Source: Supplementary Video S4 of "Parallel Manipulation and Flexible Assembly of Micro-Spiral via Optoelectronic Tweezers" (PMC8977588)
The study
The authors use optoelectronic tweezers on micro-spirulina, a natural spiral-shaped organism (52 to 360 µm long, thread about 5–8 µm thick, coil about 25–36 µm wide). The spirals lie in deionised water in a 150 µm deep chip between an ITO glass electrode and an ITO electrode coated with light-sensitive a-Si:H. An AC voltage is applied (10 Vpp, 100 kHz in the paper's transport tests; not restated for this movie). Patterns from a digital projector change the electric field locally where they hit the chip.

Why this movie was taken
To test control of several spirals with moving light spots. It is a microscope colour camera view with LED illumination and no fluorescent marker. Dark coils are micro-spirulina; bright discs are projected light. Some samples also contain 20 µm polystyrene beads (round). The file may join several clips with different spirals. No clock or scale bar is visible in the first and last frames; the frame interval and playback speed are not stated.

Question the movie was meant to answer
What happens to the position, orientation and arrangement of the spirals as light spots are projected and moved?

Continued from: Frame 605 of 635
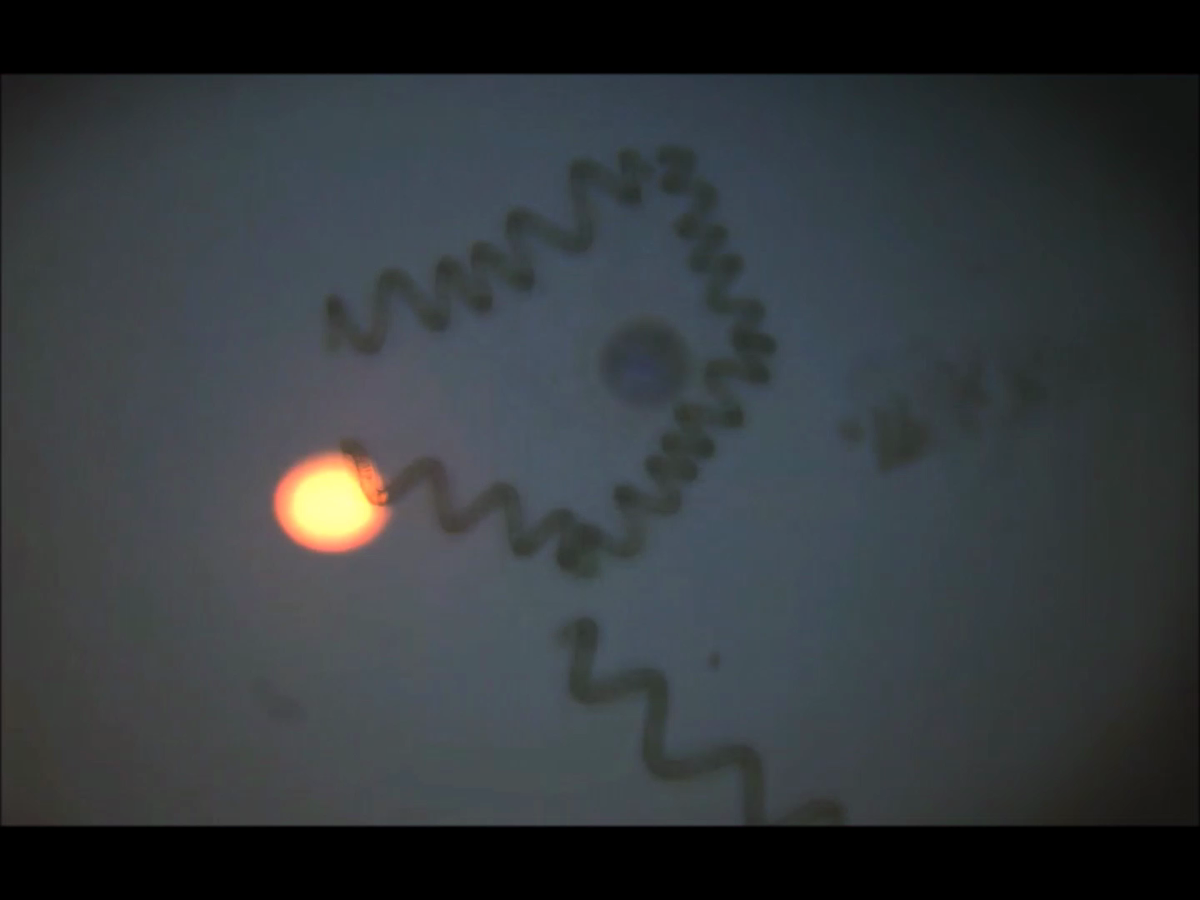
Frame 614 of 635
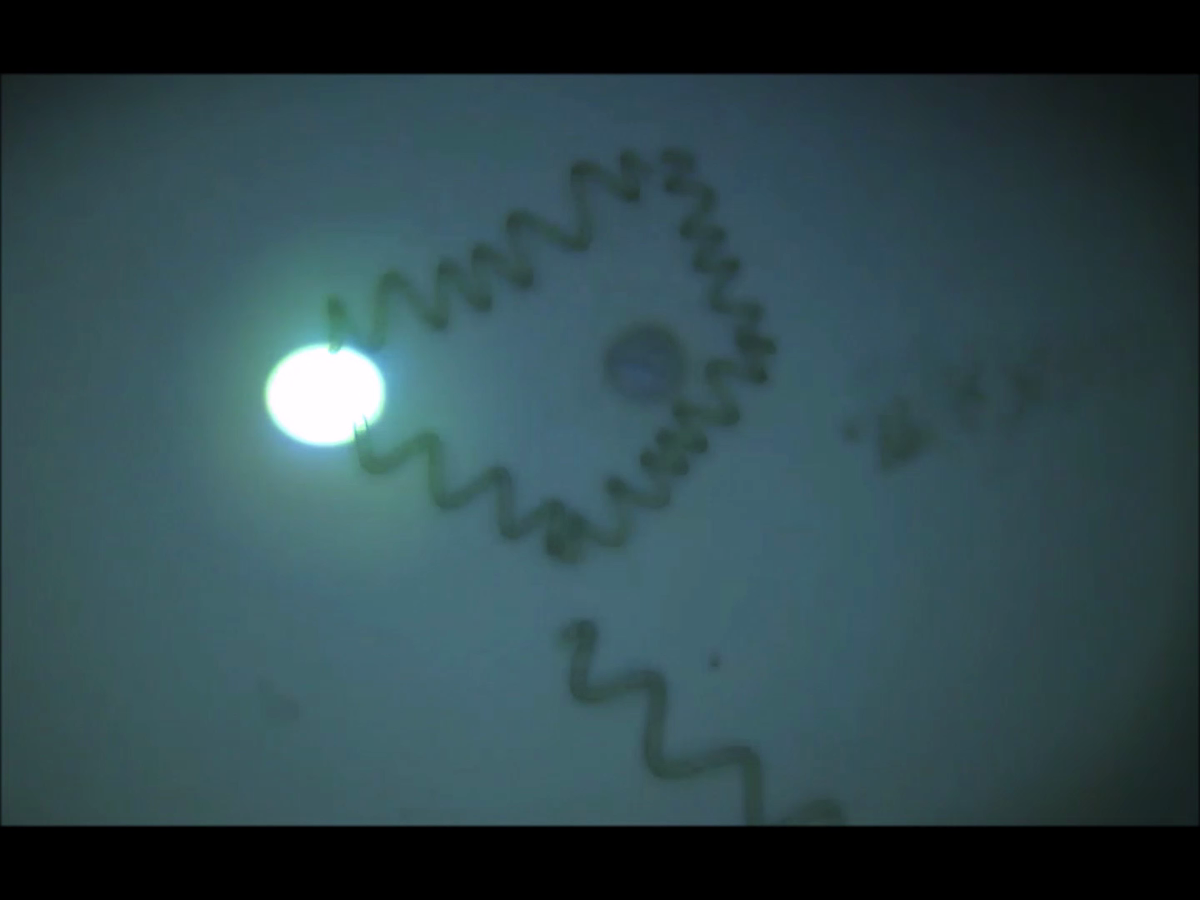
The light narrows the fourth corner by drawing the left-hand trichome toward the upper one. The spot first travels past the upper trichome's outer end, and the left-hand filament shifts only slightly. Once the spot settles in the gap and edges closer, the left-hand filament's outer end moves about one thread thickness toward it, mostly in one quick step, and its last turn enters the light. This strong dependence on distance is expected of short-range positive dielectrophoresis.

The inner end shifts outward in the same step, and the right-hand trichome's tip follows, although the spot is far from both. The pull therefore probably passes along the stiff coil and across the corner, making contact or entanglement likelier than the direct attraction I suggested earlier; adhesion is still unproven. The right-hand filament's far half stays put.

The upper trichome shifts sideways by less than half a thread thickness as the light nears its tip, then returns. Such a full return suggests an elastic restraint, such as weak surface adhesion, rather than drag alone. The glare hides whether the two ends touch, so closure is not shown.

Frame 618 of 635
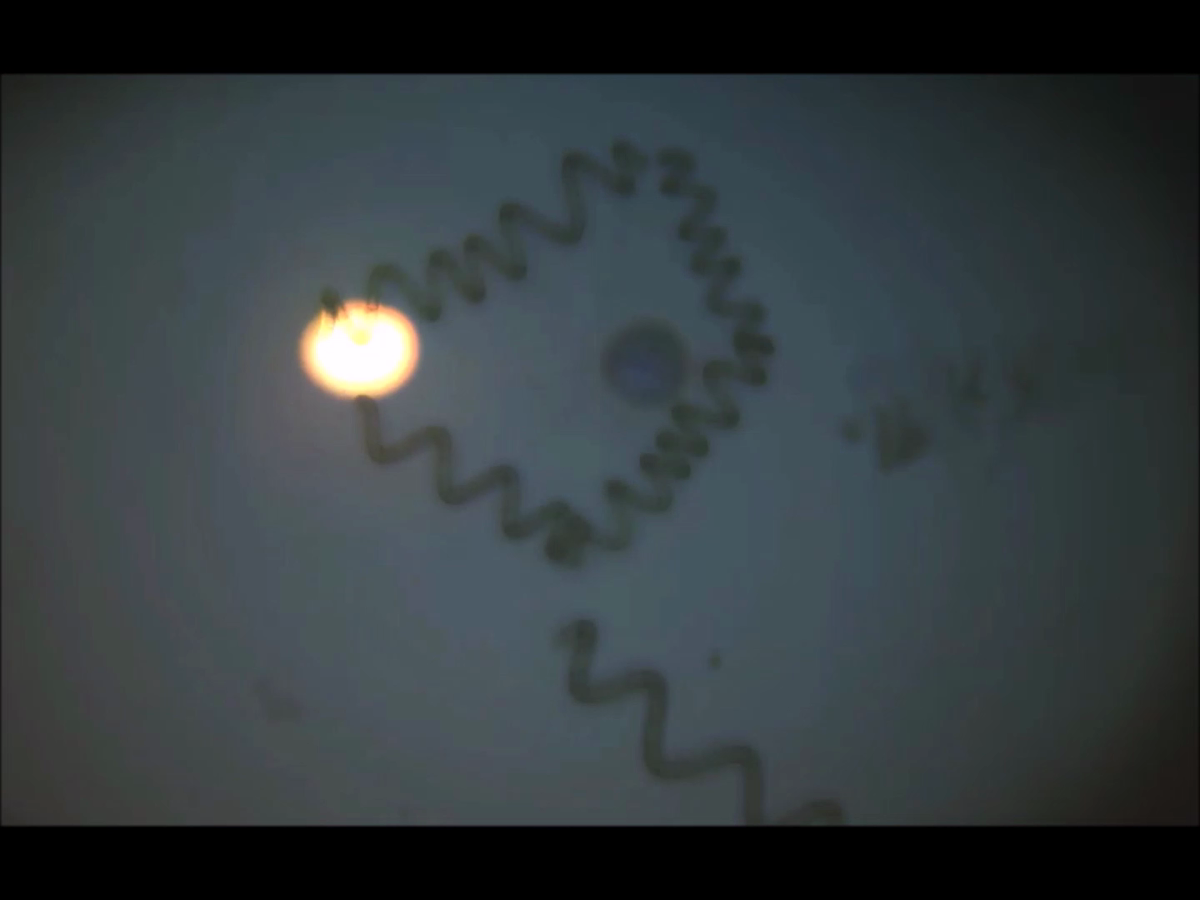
The light pulls on both sides of the last corner, but the quadrangle stays open. When the spot moves onto the upper trichome's outer end, the corner is briefly free of glare: a clear gap of a few thread thicknesses remains below the lit terminal turns, so the previous step did not close it. The left-hand trichome's end advances by up to half a thread thickness after the spot, then holds once the spot settles between the two ends, with its tip at the rim.

The upper trichome responds again, shifting about half a thread thickness away from the enclosed space, almost as a unit, probably by positive dielectrophoresis on its lit terminal turns. A firm anchor is therefore unlikely, though a weak elastic restraint still fits, and the shift persists while the light stays on that end. It slightly widens the gap with the short filament, which stays put, so those two are probably not joined. The overlap between the left-hand and right-hand trichomes persists, with little movement there.

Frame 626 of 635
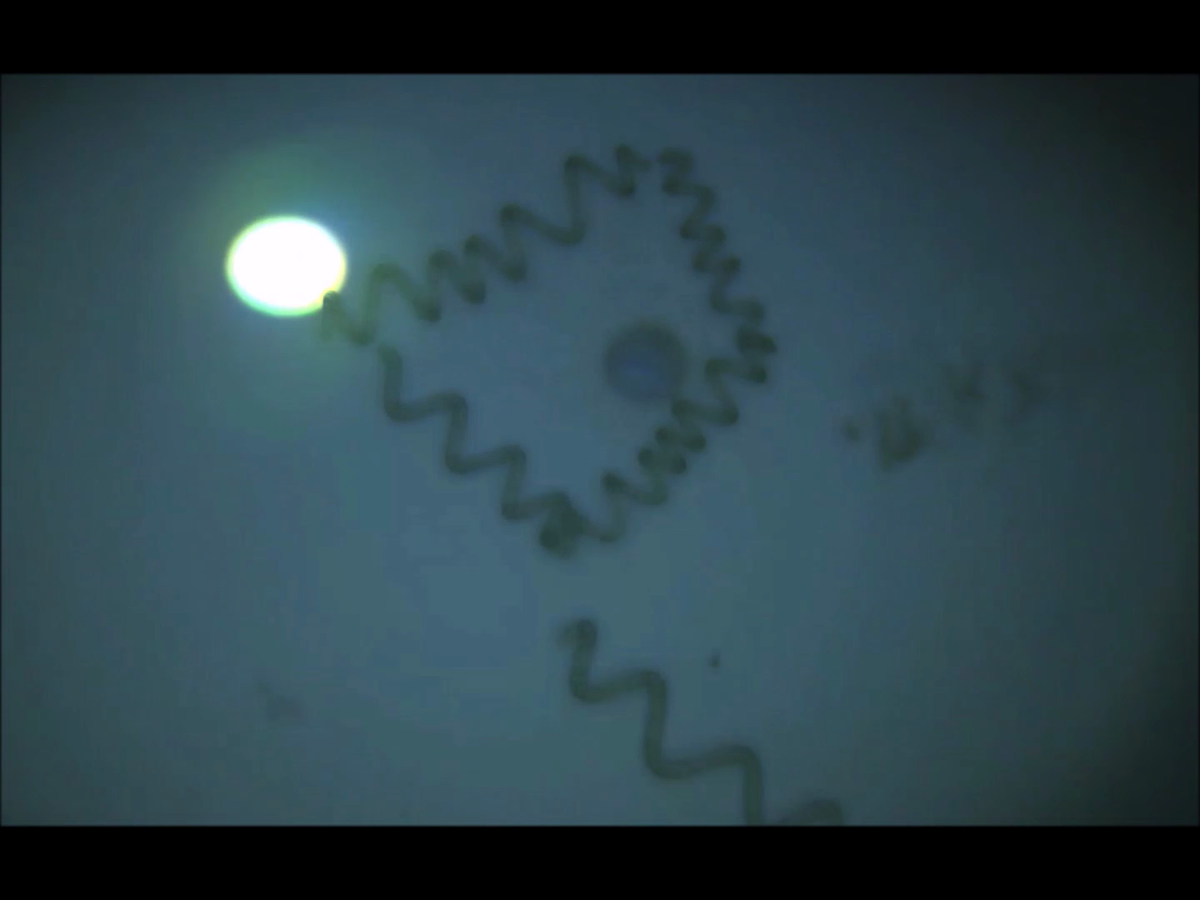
The light brings the last two ends together, so the trichomes now form a nearly continuous quadrangle. As the spot moves down onto the left-hand trichome's end, thread appears inside the light and the end advances about one thread thickness. It stays there until the spot passes inside the corner, when the end shifts inward and upward again. Both moves follow the light, as expected of positive dielectrophoresis.

The left-hand trichome becomes about 10° steeper at similar overall length, pivoting near its overlap with the right-hand trichome, whose tip is drawn along by about half a thread thickness. That corner therefore behaves as a compliant hinge that transmits force, through contact or entanglement.

The upper trichome springs back as the spot leaves its end, then shifts about half a thread thickness toward the light again when the spot moves outside its tip. This repeated, reversible shift suggests an elastic restraint. The left-hand end does not follow that last move. With the glare gone, the ends abut or leave less than a thread thickness between them. This is arrangement by field, with no proof of binding, and the narrow gap beside the short filament remains.

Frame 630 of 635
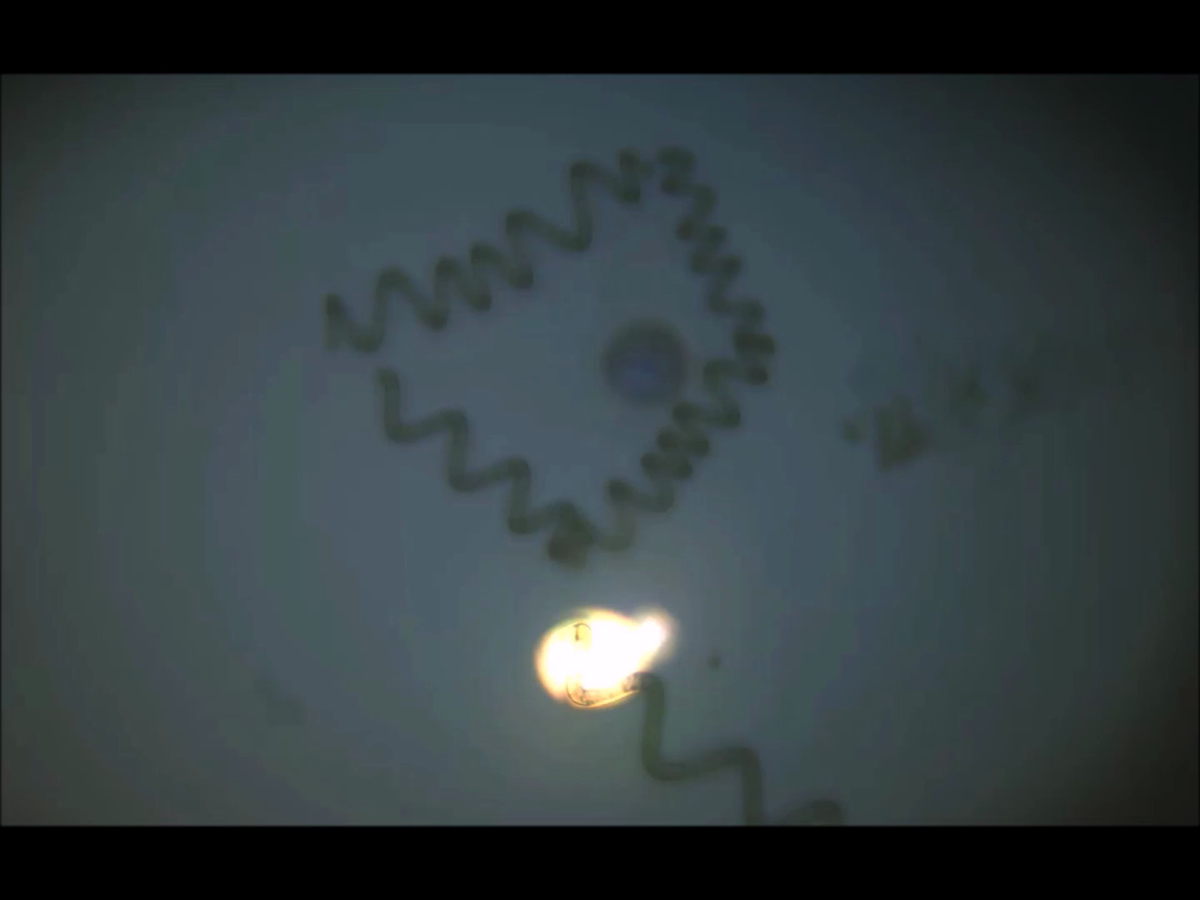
The last corner loosens once the light leaves, so its two ends were probably never bound. As the spot passes down the outside of the quadrangle, the left-hand trichome's end drops away from the upper one by about one thread thickness, mostly in one quick step, and a visible gap returns. A passing dielectrophoretic tug or elastic relaxation of the flexed coils could explain this.

The left-hand trichome's inner end and the right-hand trichome's tip shift back the same way by over half a thread thickness while keeping their overlap. Most of this comes before the spot reaches the lowest trichome, close to that corner, so relaxation explains it better than attraction to the light, with contact or entanglement holding the pair. The upper trichome also returns toward the short filament by about half a thread thickness, recovering its rest position as it did after earlier shifts.

The lowest trichome's terminal turns lie in the light but barely shift, consistent with restraint outside the view. The quadrangle's overall shape survives.

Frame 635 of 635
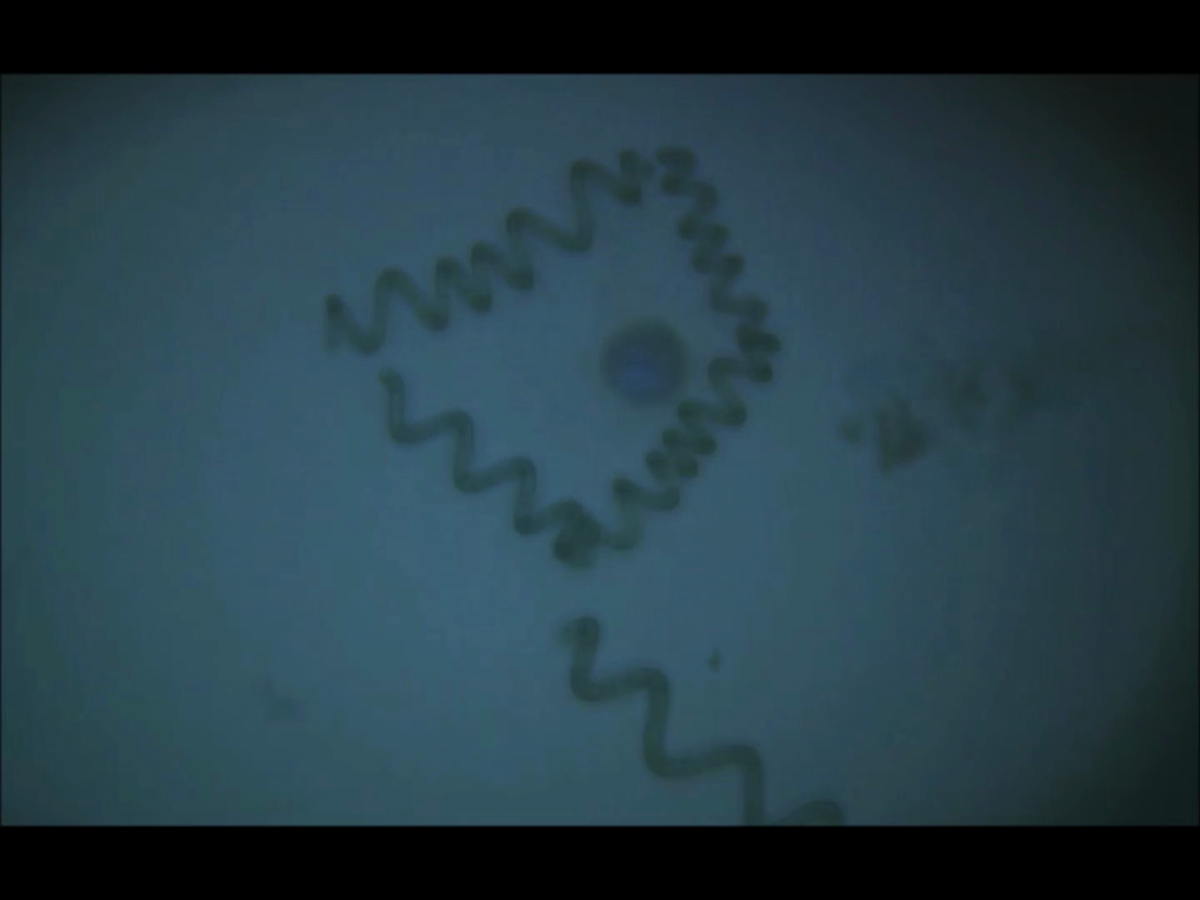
The quadrangle outlasts the light: once the spot leaves the view, its four sides nearly hold their places through the last frames. Viscous drag and weak surface adhesion, with contact or entanglement at the overlapping corner, probably suffice, since the gap between the left-hand and upper trichomes stays open and the upper and short filaments remain narrowly apart. None visibly glides away, though this brief interval cannot show whether the cells are alive or motile. Whether the AC field is still on is also unknown.

The only response is small. The right-hand trichome and the overlapping end of its neighbour shift away from the left-hand corner by about a third of a thread thickness, part of it as the spot moves to the far right and part after the light has gone. Slow elastic relaxation therefore fits at least as well as a passing dielectrophoretic tug.

The lowest trichome's turns emerge from the glare almost where they lay, without recoil. The blurred mass stays put despite light at its edge, so it is probably stuck or far from the photoconductive surface.

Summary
Spirulina trichomes are chains of cells wound into springs. Light probably steers them by positive dielectrophoresis: the illuminated a-Si:H strengthens the local AC field, and polarized cells are drawn toward it. A pull on a few cells passes through the joined chain, so the coil turns, slides or bends against drag and contacts.

The notes start at the second clip, titled as a Z-shape; a T-shape assembly comes before it. By frame 334, the spot had captured the upper trichome. Between 336 and 345 it swung and towed a second, tight-and-open filament, which folded by 388, about the first 70° of that turn occurring without the light nearby (361–373). The spot then moved the fold by its open limb and hinge (411) and opened it to about 110°, completing a Z (442). A title card interrupts at 443.

In the next scene, separate trichomes were turned and towed one at a time. The short and right-hand filaments made three sides by 589, and the left-hand filament supplied the fourth between 592 and 602. The last corner nearly closed at 626, loosened by 630, and the quadrangle kept its overall shape after the light left view (635).

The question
In the frames described (291 onward), trichomes near the spot move toward it, those caught near an end swing round after it, and sequential handling arranges four into a near-quadrangle. The movie answers this clearly for position and orientation: see 334–345 for capture and towing, and 592–602 for turning and placement. It answers only partly for arrangement. Frames 546, 605 and 635 show the assembly forming and persisting, but the last corner reopens and another narrow gap remains. Some turning continues without nearby light (361–373, 517–543), so elastic recoil or forces between filaments also act. Distant filaments mostly stay put, arguing against bulk flow. There is no field-off or light-only control, so dielectrophoresis is inferred, and binding or lasting stability is not shown.

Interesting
Pitch varies between trichomes and apparently within one (345, 546). In other work, bright light, predators, warmth and mechanical stress alter the Arthrospira helix, and coiling makes trichomes much stiffer than straight ones [PMC5945045]. Here the variation is clear but not its cause. Following released single filaments over time, then measuring pitch and stiffness, would separate elastic strain from set shape.

One filament assembly folds and opens at a crowded junction (361–442), while other coils rotate almost rigidly. The hinge could be a weakened site, such as dying cells, or two entangled filaments; the stub projecting past it (415–437) leans toward two, without deciding. Focus stacks with membrane and viability dyes would test this.

Beads travel with the first-scene filaments. In a similar chip, polystyrene beads were pushed away by light [PMC8000357], so beads that follow trichomes toward it are probably attached. Some trichomes also keep their contacts and move together (396–442, 602–635), while the upper trichome springs back after each small tug (611–630). A sticky polysaccharide sheath is one guess; entanglement or polarization are others. Switching the field off, staining polysaccharide, and repeating with enzyme-treated trichomes or differently coated beads would distinguish them.

